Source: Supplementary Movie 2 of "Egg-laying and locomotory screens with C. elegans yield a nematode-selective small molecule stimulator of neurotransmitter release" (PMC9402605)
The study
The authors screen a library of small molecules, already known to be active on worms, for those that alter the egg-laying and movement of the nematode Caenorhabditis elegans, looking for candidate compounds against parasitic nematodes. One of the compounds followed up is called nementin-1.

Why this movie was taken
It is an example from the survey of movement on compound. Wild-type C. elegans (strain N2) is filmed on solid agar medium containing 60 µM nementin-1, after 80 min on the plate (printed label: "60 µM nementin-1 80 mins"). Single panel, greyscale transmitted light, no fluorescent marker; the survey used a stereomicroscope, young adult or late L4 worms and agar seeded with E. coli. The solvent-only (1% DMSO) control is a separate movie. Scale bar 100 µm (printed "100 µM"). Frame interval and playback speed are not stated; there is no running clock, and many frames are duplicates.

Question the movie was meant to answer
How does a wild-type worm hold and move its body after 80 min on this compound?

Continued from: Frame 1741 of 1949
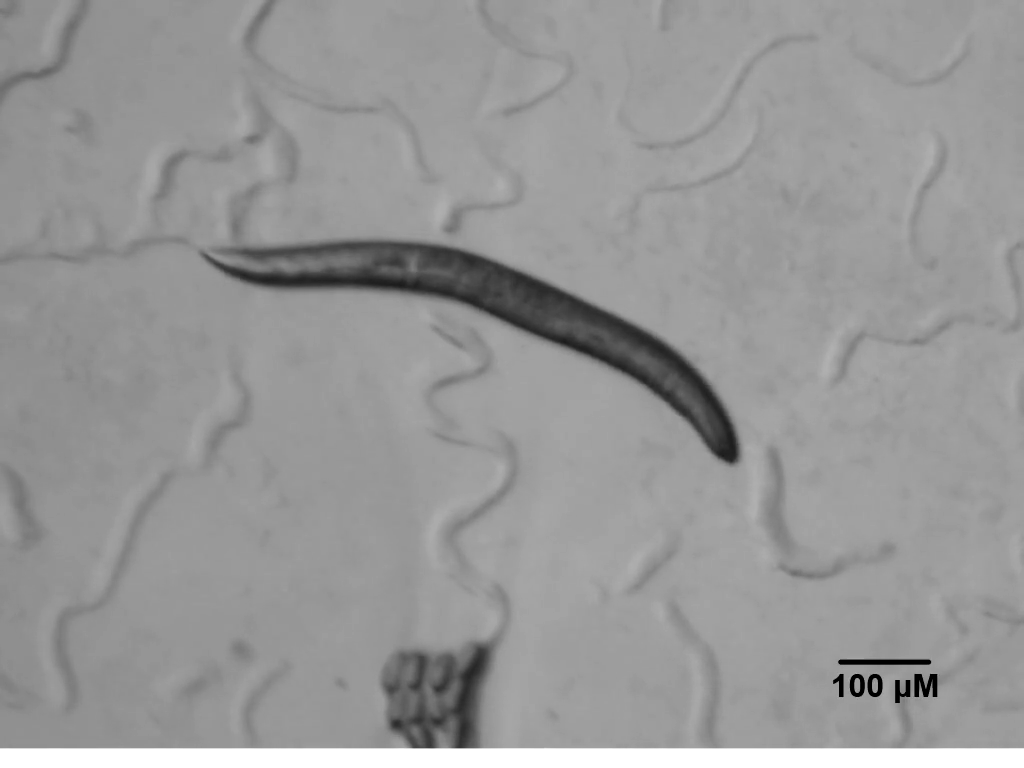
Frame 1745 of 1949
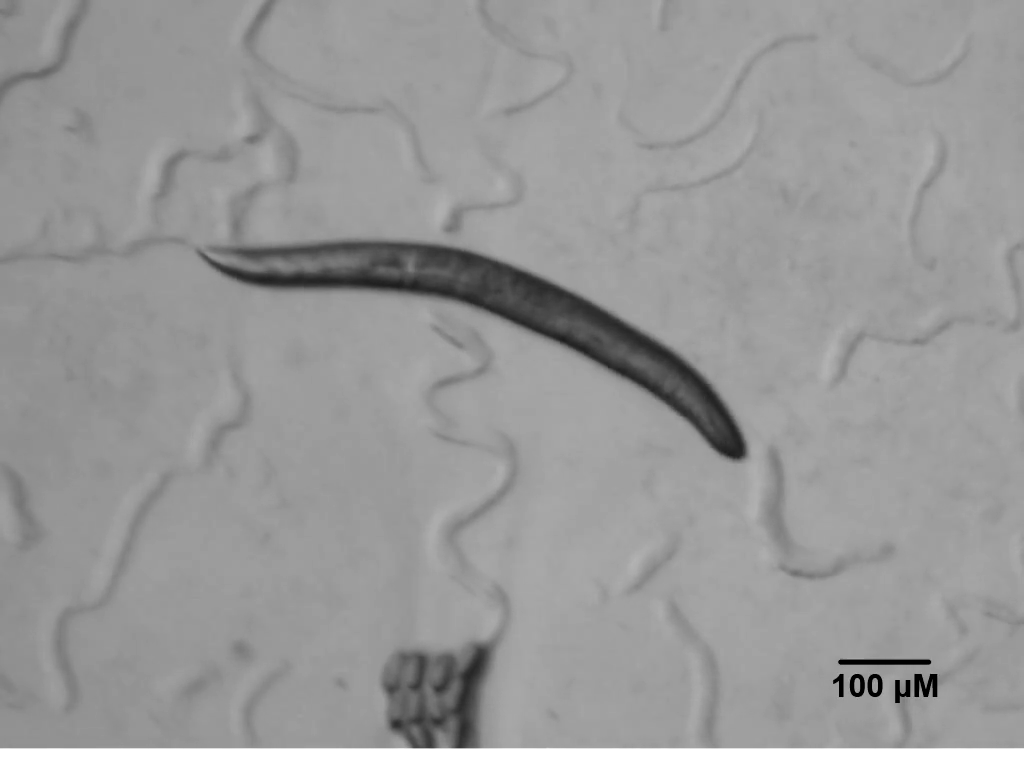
The motor system carries on releasing the front bend, and both ends creep further apart. The probable head swings outward by roughly 9 µm, almost entirely in the first half of the interval, and then holds. The pale line behind it shifts about 4 µm the same way, so the neck and front trunk take part and the body settles into a smoother, shallower arc. The muscles inside the bend are probably still relaxing, with opposing muscles or elastic cuticle straightening it.

The probable tail tip slides back by about 5 µm, and the midbody landmark by only 2 to 3 µm, near the limit of resolution. The straight-line distance between the ends grows by about 2%. Unbending explains some of this; a small fall in tone on both sides could explain the rest. No bend travels along the body, so this is the same two-ended release continuing, neither a reversal nor a forward step. An ordinary pause would also fit.

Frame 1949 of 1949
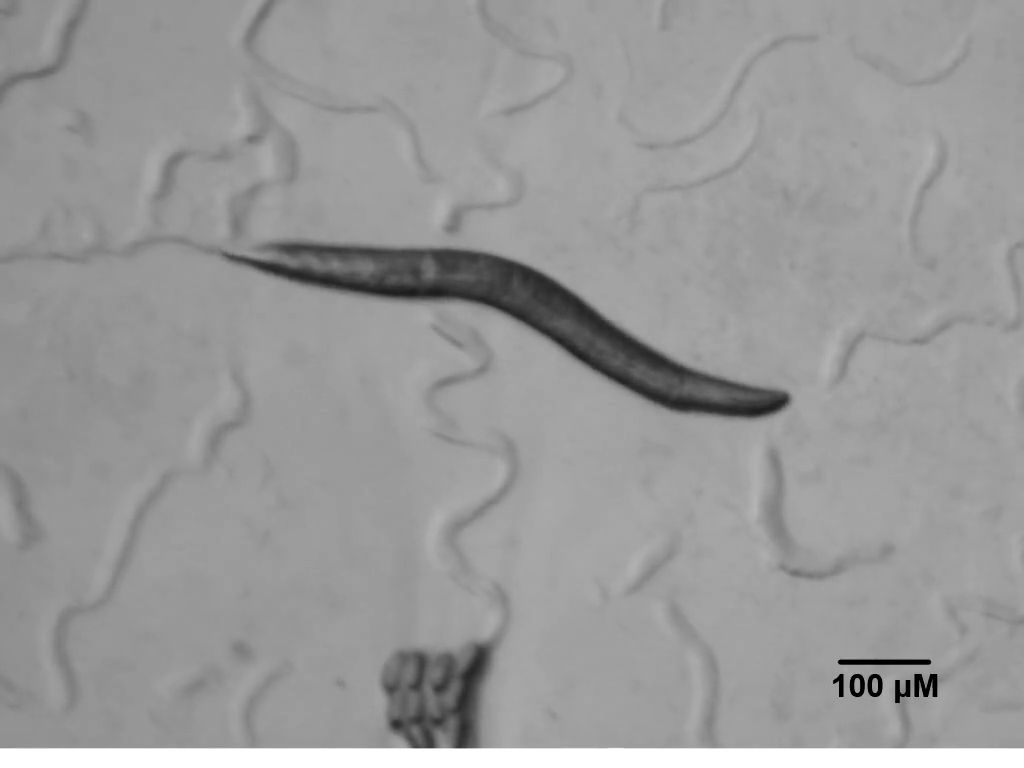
The motor system ends with another small forward shift, combined with a full swing of the head to the opposite side. Early on, the head muscles release their curve and the midbody landmark and tail begin to advance. Opposing muscles then bend the neck into a counterbend, and the midbody arc tightens into a distinct bend, giving a shallow S. The nose curls briefly back to its old side, then swings outward again, and as it does so the midbody slips back several micrometres while the front lengthens by about 3%, before the midbody recovers. The midbody ends about 17 µm ahead and the rear roughly 27 µm ahead, so the stretch between them has shortened.

Tail and midbody advancing together fits weak B-type forward drive, yet the midbody bend stays ahead of the landmark and does not run to the tail. The drawn-out, fine tail tip supports my head–tail assignment. Overall, the muscles can contract and relax on both sides, but often the two sides seem to act together, changing body length, and rarely do bends join into a travelling wave. That suggests impaired coordination rather than paralysis, though ordinary dwelling cannot be excluded from this worm alone.

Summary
Body-wall muscle bends the pressurised worm by contracting on one side while the other relaxes. Crawling requires motor-neuron coupling and stretch feedback to pass these bends along the body. Times are frame numbers, as there is no clock. The probable head swung to both sides throughout, but bends usually faded or stood still in the front trunk (85–321). Whole-body movement came in short bursts: a shift forward that was undone (321–569), a partial step with a bend moving into the front trunk (685–865), and a backward slip of up to about 40 µm, partly recovered (869–1113). The tail hooked during that slip, kept the hook through 1381, then swept across (1381–1625). Alongside these, the front of the worm repeatedly lengthened and shortened along its own midline, about ten times in all. The largest cycle came at 321–569; strong shortenings followed at 685–865 and 1057–1113. A last forward shift of about 17 µm (1745–1949) left the midbody only about 33 µm ahead of its start, a small fraction of its roughly 0.65 mm length.

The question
Partly answered. After 80 min on nementin-1 the worm held a long, shallow posture, uncoiled, and moved in brief, uneven bursts that gained little distance. It was not paralysed: the head (317, 1301, 1949) and tail (1113, 1625) bent strongly to both sides. No complete head-to-tail wave was clear; 685–865 came closest. Instead the ends often moved toward or away from the midbody together (317–321, 673–685, 1309–1373), as expected if muscles on both sides contract or relax at once. In acr-2(gf) mutants, overactive cholinergic neurons with reduced GABA release cause spontaneous shrinking, called convulsion (PMC2787625), and the repeated length changes here resemble a mild form of it. In the study's separate solvent control at 80 min, worms crawl in deep travelling waves, and one advances about 0.7 body lengths within a stretch of the film. That makes a compound effect likely, but one treated worm cannot prove it and ordinary dwelling could share some features. Unknown playback speed prevents rate comparison.

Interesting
First, the distance from midbody to nose ranged from about 410 to 464 µm, and the trunk between midbody and neck changed by up to 13% in one cycle (321–569). Tone shared by both sides probably fluctuates; I am fairly sure of the length changes, less of their cause. Normal defecation also includes body contractions, repeated every 50 to 60 s (PMC4657007), so timing matters. Calcium imaging of dorsal and ventral muscle in real time would test this.

Second, the tail held a hook for much of the movie while the head kept moving (1113–1381), then reversed it by 1625. Posterior motor output may be uncoupled from the head, or the agar may simply hold the tail. In other work, the posterior circuit can generate its own rhythm when coupling through the neck is interrupted (PMC5780042). I am fairly sure of the independence, unsure of the cause. Imaging A- and B-type motor neurons, and comparing worms swimming in liquid, would separate these.

Third, tightly clustered, egg-sized ovals lie nearby throughout. They could be a clutch laid in one burst, but their identity and parent are uncertain. Higher magnification and continuous filming of single adults with and without compound would show whether laying is clustered.

